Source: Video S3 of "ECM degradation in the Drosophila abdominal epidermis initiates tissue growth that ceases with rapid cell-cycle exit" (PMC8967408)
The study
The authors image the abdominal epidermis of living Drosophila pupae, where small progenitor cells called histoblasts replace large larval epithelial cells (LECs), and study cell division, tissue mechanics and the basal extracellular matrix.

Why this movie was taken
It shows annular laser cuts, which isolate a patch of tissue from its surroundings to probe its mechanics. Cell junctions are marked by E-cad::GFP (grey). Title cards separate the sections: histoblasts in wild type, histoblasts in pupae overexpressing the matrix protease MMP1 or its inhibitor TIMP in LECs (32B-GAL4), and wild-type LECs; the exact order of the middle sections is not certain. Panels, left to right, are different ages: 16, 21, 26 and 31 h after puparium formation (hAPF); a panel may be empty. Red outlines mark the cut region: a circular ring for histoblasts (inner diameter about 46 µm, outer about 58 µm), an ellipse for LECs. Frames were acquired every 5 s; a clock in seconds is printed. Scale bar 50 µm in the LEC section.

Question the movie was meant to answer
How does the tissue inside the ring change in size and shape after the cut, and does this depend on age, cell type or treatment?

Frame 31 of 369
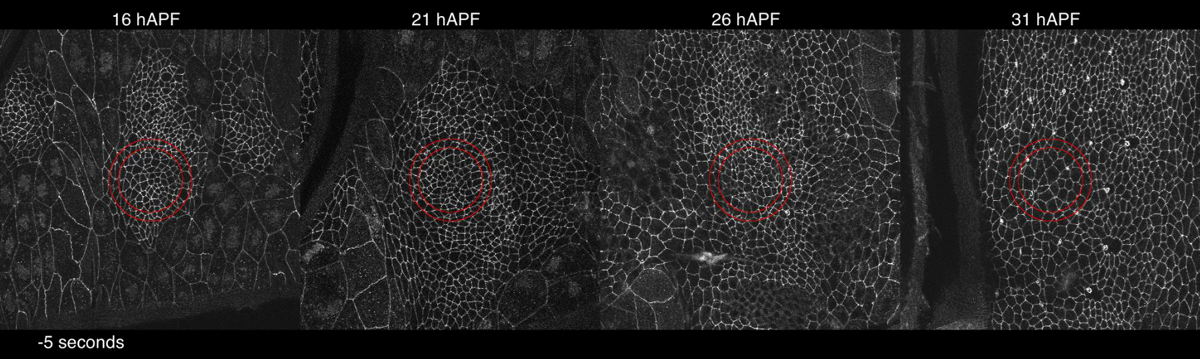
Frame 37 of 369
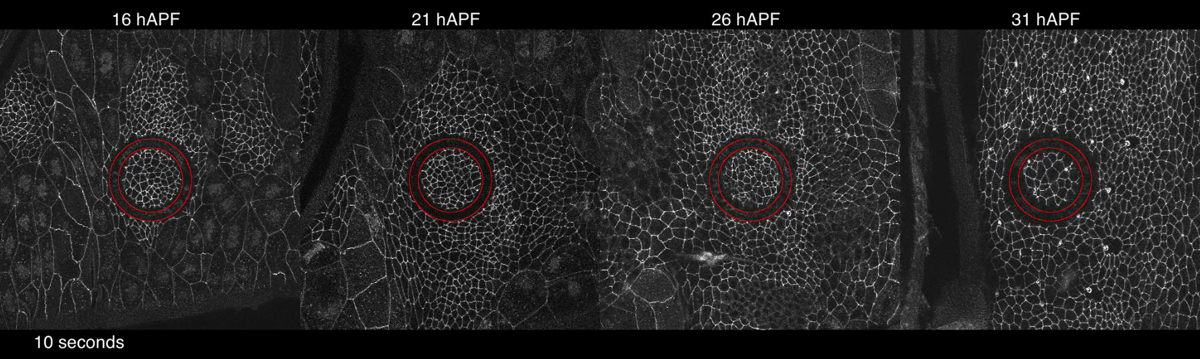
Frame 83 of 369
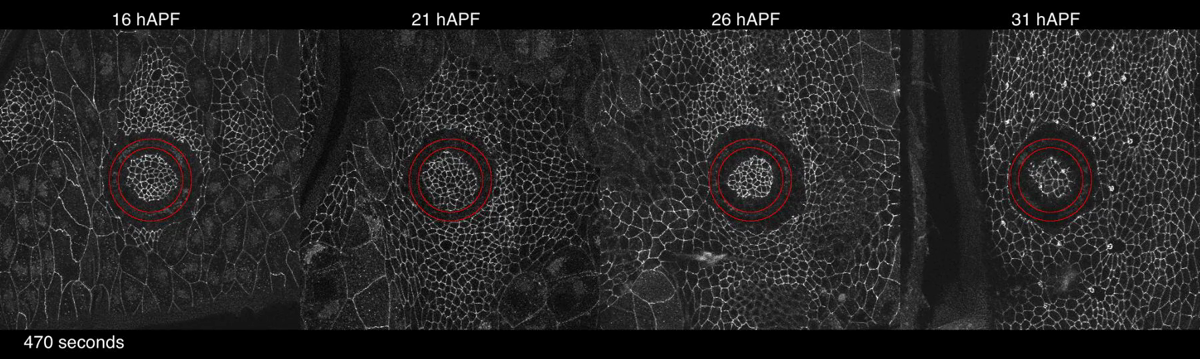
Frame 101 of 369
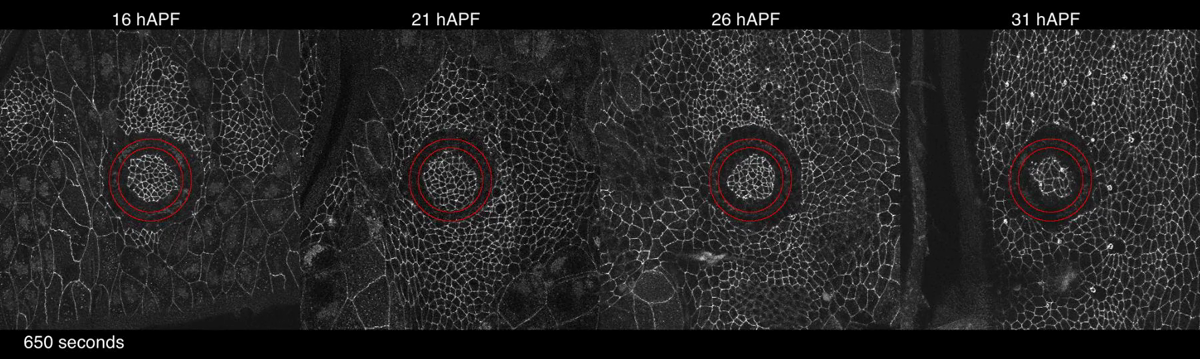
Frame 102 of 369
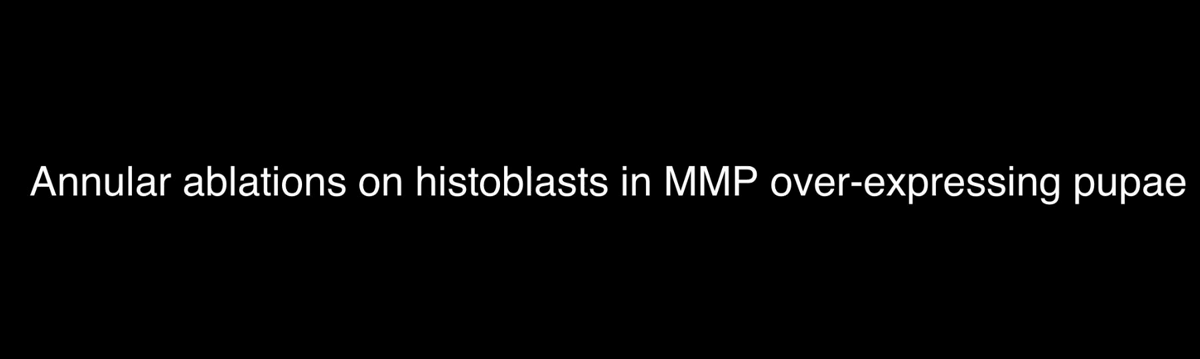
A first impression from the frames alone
Recoil size and speed do not scale along one axis, so the matrix may act both as a spring and as a brake. Seen: young wild-type islands recoil little and slowly (about 17-30% over 5-6 min). TIMP islands recoil very little and quickly (about 4%, over by 30 s). MMP 21 hAPF and older wild-type islands recoil more and quickly. Established: in a simple viscoelastic sheet, weakening only an elastic anchor at fixed drag gives a larger but slower recoil, and weakening only drag gives a faster recoil with the same end point. Inference: from wild type to MMP at 21 hAPF both drag and elastic restraint must fall, while TIMP seems mainly to add elastic restraint. Matrix turnover could turn a solid-like anchor first into a slipping, frictional one (slow creep at 16-21 hAPF) and then into almost none. Changed contractility or active contraction could mimic this, and there is one pupa per condition.

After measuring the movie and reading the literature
Matrix may slow recoil as well as limit it
When a disc of fly skin is cut free, young discs shrink slowly from the rim inwards; in single examples a model needs an outside drag as well as an outside spring in 6 of 10 discs, but only one of four age-matched comparisons clearly ties the drag to matrix loss, and the paper's averaged relaxation times run the other way.

What could not be tested comes first. There is one pupa per condition, no matrix is imaged during recoil and tissue stiffness is unknown. The paper's own averages speak against the first reader's premise: relaxation time rises with age in wild type and is shortest in TIMP, and it rises in larval cells too. That is what a weakening spring at constant drag predicts.

In the movie, the amplitudes are as described. At 120 s area loss is 14-23% in WT16/21, 42% in WT26, 59% in WT31, 38% in MMP21 and 3.4% in both TIMP discs. Half-times shorten from 70 s in young wild type to 45 s in MMP21 and 20 s in WT31. By the paper's slope method MMP21 is instead slow. The claim of quick TIMP recoil fails in both discs. MMP21 later re-expands almost fully.

Where the tissue moves is more informative. In WT16 and WT21 the rim contracts first and the centre follows over minutes; in WT31 the centre moves at once. A model holding tension, outside springs, outside drag and internal viscosity needs outside drag in 6 of 10 discs. Two discs do not need it, and the two TIMP discs cannot be judged.

Does MMP1 lower the drag? Of four age-matched pairs, the 21 h pair says so clearly: forcing equal drag doubles the misfit, tension alone triples it and stiffer tissue alone fails. The 16 h pair agrees weakly and can be explained by stiffness. The 26 h pair is uninformative, and the 31 h pair goes the other way. As a control, WT16 and WT21 need no drag change, only tension. One common factor for drag and spring fits the 21 h pair nearly as well as two, so a single viscoelastic anchor is enough; but tissue stiffness and tension changing together would look the same. A slipping anchor adds little.

I could not explain the conflict with the published averages. I suspected cell loss at the rim, but a crude rim measurement did not show it.

The paper plots size, speed and relaxation time and models the elastic part only. The nearest analysis with external friction is in the fly embryo. What remains new is small and conditional: drag on the basal side that may fall with matrix loss. The cause is inferred. Refitting the authors' deposited recordings would decide it.

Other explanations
1. Spring weakens at fixed drag. For: published means, where relaxation time rises with amplitude (WT about 7-8 s young, 9-15 s old; TIMP about 5 s; LECs about 13 to 20-24 s). Against: shared drag doubles misfit in the 21 h pair. 0.3.
2. Tissue modulus and tension change together. For: cannot be excluded at 21 h if tension is also free (the single-factor fit, 0.0063, is this too), and modulus alone fits the 16 h pair. Against: modulus alone fails at 21 h (0.0203); MMP1 is driven in LECs. 0.2.
3. Tension or myosin alone. For: fully explains WT16 v WT21. Against: triples misfit in WT21 v MMP21 and WT16 v WT26; junctional myosin falls with age (Fig 2M-P). 0.07 for the MMP21 difference.
4. Active contraction or wound spreading. For: MMP21 and WT26 re-expand. Fits stop at 185-310 s, so early creep is less exposed. 0.3 as contributor.
5. Pupa-to-pupa variation or uneven cuts. For: n = 1; MMP DV strain spans about 0.1-0.45 in the paper; MMP31 is out of order. 0.4 as contributor.
6. Clock error would rescale times but not the order within one section.

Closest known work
Nearest: PMC8967408 (source, opened): same cuts, same amplitudes and relaxation times, elastic resistance falling with matrix loss; no drag term or dynamics.
PMC6509404 (opened in passages): fly embryo treated as a viscoelastic sheet with external friction, fitted to deformation over time; friction rises while tissue softens, and bead elasticity and viscosity change together. Same idea; differs in tissue, force method and a vitelline-side source of friction.
PMC10843330 (opened in passages): fast and slow relaxation after wing cuts; no matrix manipulation in those passages.
PMC6035286 (search abstract only, not opened): MMP remodelling shapes wings and legs.
Left as new: possible drag from the basal side falling with MMP1, and edge-to-centre creep in young histoblast discs.

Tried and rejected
Rim loss at the cut: I suspected that the published means start with a damage step (45.5 um to the first 5 s point). A crude rim measure found no such step in WT16, WT21 and TIMP16 (rim at 33 px against ring 32 px in the first frames). The drawn ring may bias it, TIMP26 was unreadable and MMP16 gave 29 px. So why the averages disagree is unresolved. TIMP's relaxation time of about 5 s does equal one frame interval.
Paper-style slopes: 31-84 s in WT, 48-110 s in MMP16/21/26, not 7-15 s; MMP31 AP 615 s unusable.
TIMP fits: parameter bounds or radius-dependent (TIMP26 g 0.1 to 1950). WT31 and MMP26: strain too large for linear theory.
k depends on tracking radius (WT21 12.5-23.6; MMP21 1.5-3.3), g less (12-28% in WT16, WT21, WT26, MMP21).
Radial fits gave small negative centre strain early in WT16/21, a limit of the cubic shape; a separate small-disc track gave about zero.
Fixed-template tracking agreed early but lost correlation late and failed for MMP26. Synthetic data recover g and k.

